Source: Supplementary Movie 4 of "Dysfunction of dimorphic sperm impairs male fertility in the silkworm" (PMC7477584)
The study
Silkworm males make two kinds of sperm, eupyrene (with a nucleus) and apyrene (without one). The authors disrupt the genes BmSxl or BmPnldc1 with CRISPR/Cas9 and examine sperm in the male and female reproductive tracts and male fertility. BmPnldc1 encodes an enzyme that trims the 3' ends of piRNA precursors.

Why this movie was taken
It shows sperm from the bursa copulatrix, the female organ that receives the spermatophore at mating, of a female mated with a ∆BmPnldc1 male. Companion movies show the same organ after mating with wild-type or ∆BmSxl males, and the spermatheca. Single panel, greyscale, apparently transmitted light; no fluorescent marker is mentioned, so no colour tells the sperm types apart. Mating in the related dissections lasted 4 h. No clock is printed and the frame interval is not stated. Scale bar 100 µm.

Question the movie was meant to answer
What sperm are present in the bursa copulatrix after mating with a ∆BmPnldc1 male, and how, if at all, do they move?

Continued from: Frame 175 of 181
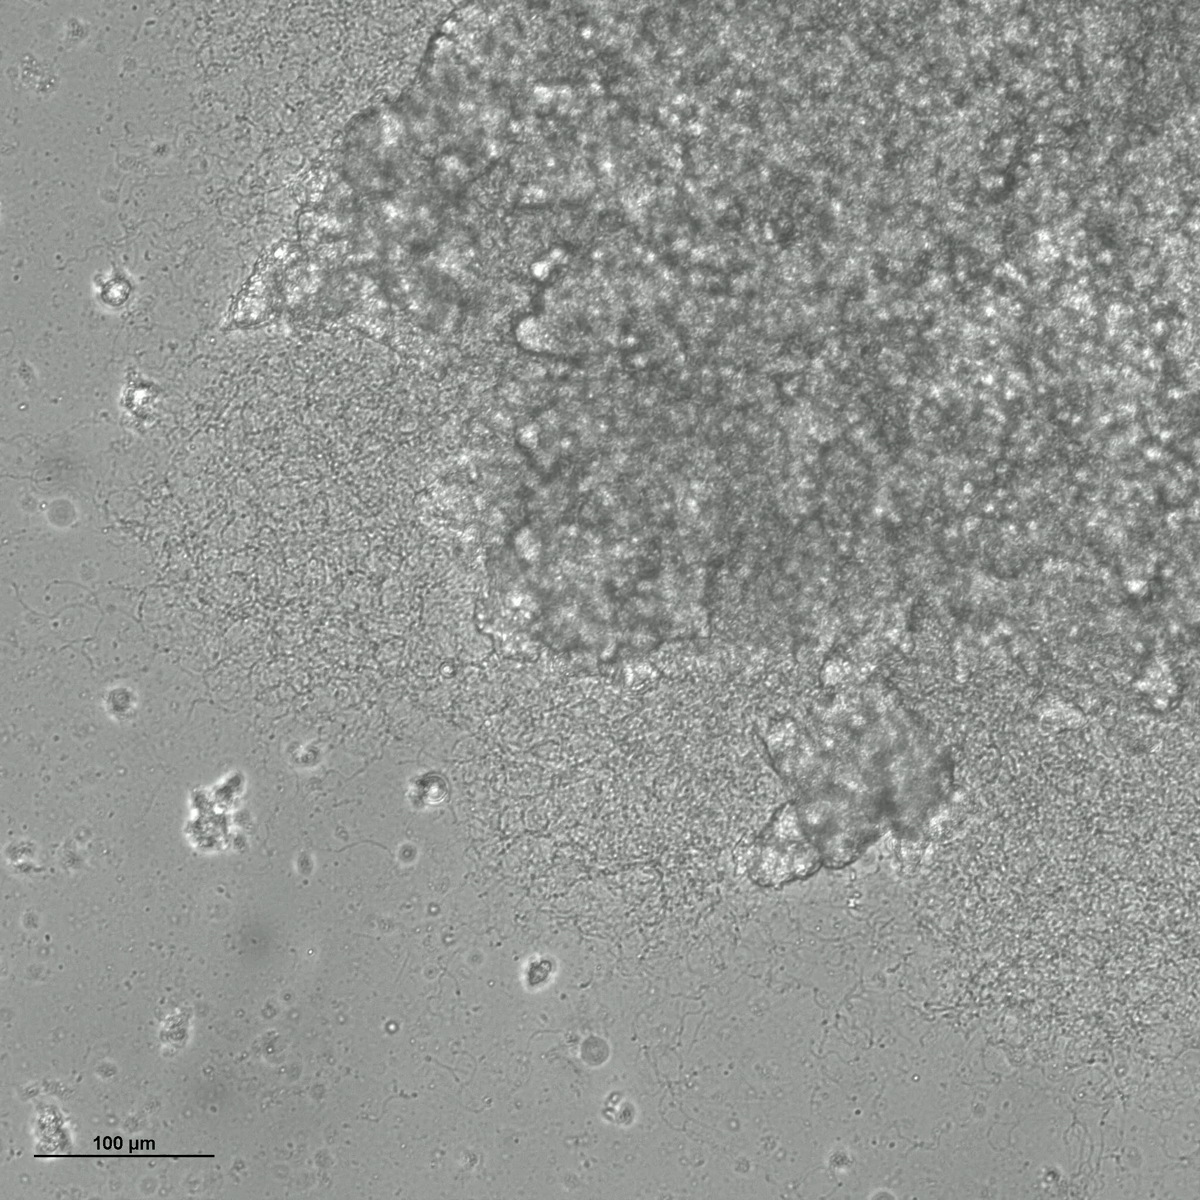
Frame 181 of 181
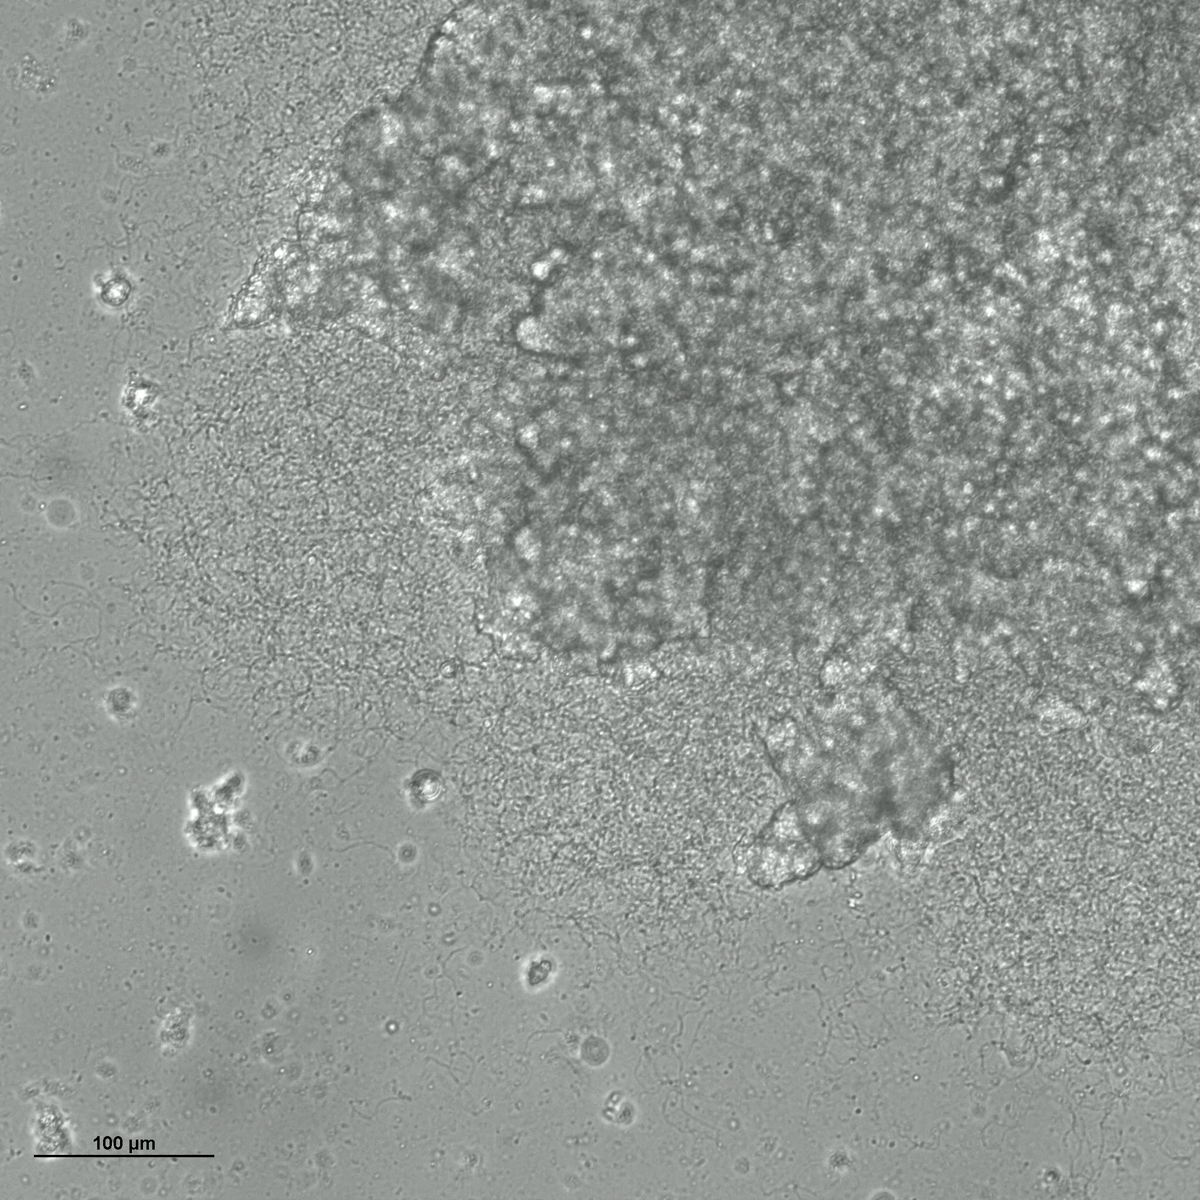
The loose sperm are still beating as the movie ends, and they rock the rounded body once more. Its striped face moves about 3–4 µm away from the felt and toward the main clump, and its granular lobe narrows, while the smaller body and the felt's bright granule stay put. This reverses the last shift, again fitting alternating local forces better than flow. The thread that hugged its felt-facing side has left or gone out of focus, so a lasting tether there looks unlikely; its departure may have released a pull, but the order cannot prove that. Above the body, threads still curve through the fluid, and the long arch beside the smaller body barely changes.

Overall, the BmPnldc1-mutant male transfers plentiful loose sperm, many of them persistently motile. They mix locally without lasting spread, and no bundle visibly leaves the clumps. The swimmers are probably apyrene: they are thin and wavy, like those that writhe in the bursa after a wild-type mating, and the long, smooth filaments seen there and after a ∆BmSxl mating do not appear. In the companion movie, similar wavy sperm fill the spermatheca after a ∆BmPnldc1 mating, so such sperm can evidently leave the bursa. Nuclear staining would confirm their type.

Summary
The male's spermatophore delivers sperm and seminal secretions into the bursa, where, from other work, the protease initiatorin activates apyrene sperm and helps free eupyrene sperm from bundles [PMC10926456]. Here a BmPnldc1-mutant male has transferred dense clumps, probably coagulated secretion with packed sperm, surrounded by a felt of thin, wavy loose sperm (frame 1). By frame 13 the threads had changed their curves while debris held still, so flagella, probably powered by dynein, were bending rather than drifting. Bending continued to frame 181 without decline: the felt lost almost all resemblance to its earlier arrangement within a few dozen frames, while the clumps barely changed. It moved a rounded body at the fringe: a shift toward the felt (frame 33), an apparent roll (frame 76), a gradual return toward the felt (frame 87), then small reversing movements (frames 111–181), while a smaller body nearby stayed put. Threads more than about 10 µm apart moved almost independently, so local, uncoordinated pushes and pulls explain this better than flow. Opposing forces, entanglement or sticking to the glass probably kept the beating from becoming travel: the felt made no lasting advance and the clumps visibly released no bundle. The frame interval is unknown, so beat rates and speeds cannot be given.

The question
The movie shows plentiful loose sperm in the bursa (frame 1), and they move: filaments bend, loop and change course beside fixed debris (frames 13, 42, 97, 143 and 181). The movement is local, with no lasting spread of the population. Comparison makes their type fairly clear. After a wild-type mating the bursa holds both thin, wavy, writhing threads and long, smoothly curved, less mobile filaments; after a ∆BmSxl mating, when apyrene sperm should be scarce, the long filaments dominate and lie almost still. This movie shows only the thin, writhing kind, so the visible sperm are probably apyrene and eupyrene sperm are absent or rare, though the clumps could hide some. Other papers agree that BmPnldc1 loss spares apyrene sperm and keeps eupyrene bundles from leaving the testis [PMC8970482, PMC10926456]. Nuclear staining would settle it. Whether abundance or beat rate is normal needs counts, timed recordings and repeats.

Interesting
First, motility goes with the thin sperm. They writhe here and in the wild-type bursa, while long filaments in the ∆BmSxl bursa barely move. Eupyrene sperm may simply start later, since they are known to stay immotile longer and swim more slowly [PMC10926456], or they may need apyrene sperm nearby. I am fairly sure of the contrast, less of the cause, with one movie per genotype. Timed recordings of ∆BmSxl sperm with and without ∆BmPnldc1 sperm added would separate these.

Second, the felt stays in place despite persistent beating (frames 1–181), yet the companion spermatheca movie after a ∆BmPnldc1 mating is full of similar wavy sperm, so they can leave the bursa. Unaligned flagella may cancel one another, some are held at their ends (a bowed marginal thread, frames 42–97), or the dissected organ lacks a muscular, chemical or duct-wall cue. Comparing sperm on non-stick glass, in narrow channels and with spermathecal extract would help.

Third, the rounded body shifts and appears to rock repeatedly (frames 33, 76–87, 122–133, 175–181), and a second body also moves by 1–2 µm. Sperm may mechanically mix spermatophore contents through brief contacts. I am fairly sure the forces are local, less sure that the body rolls rather than deforms. Tracking added beads, with and without a dynein inhibitor, would test this.

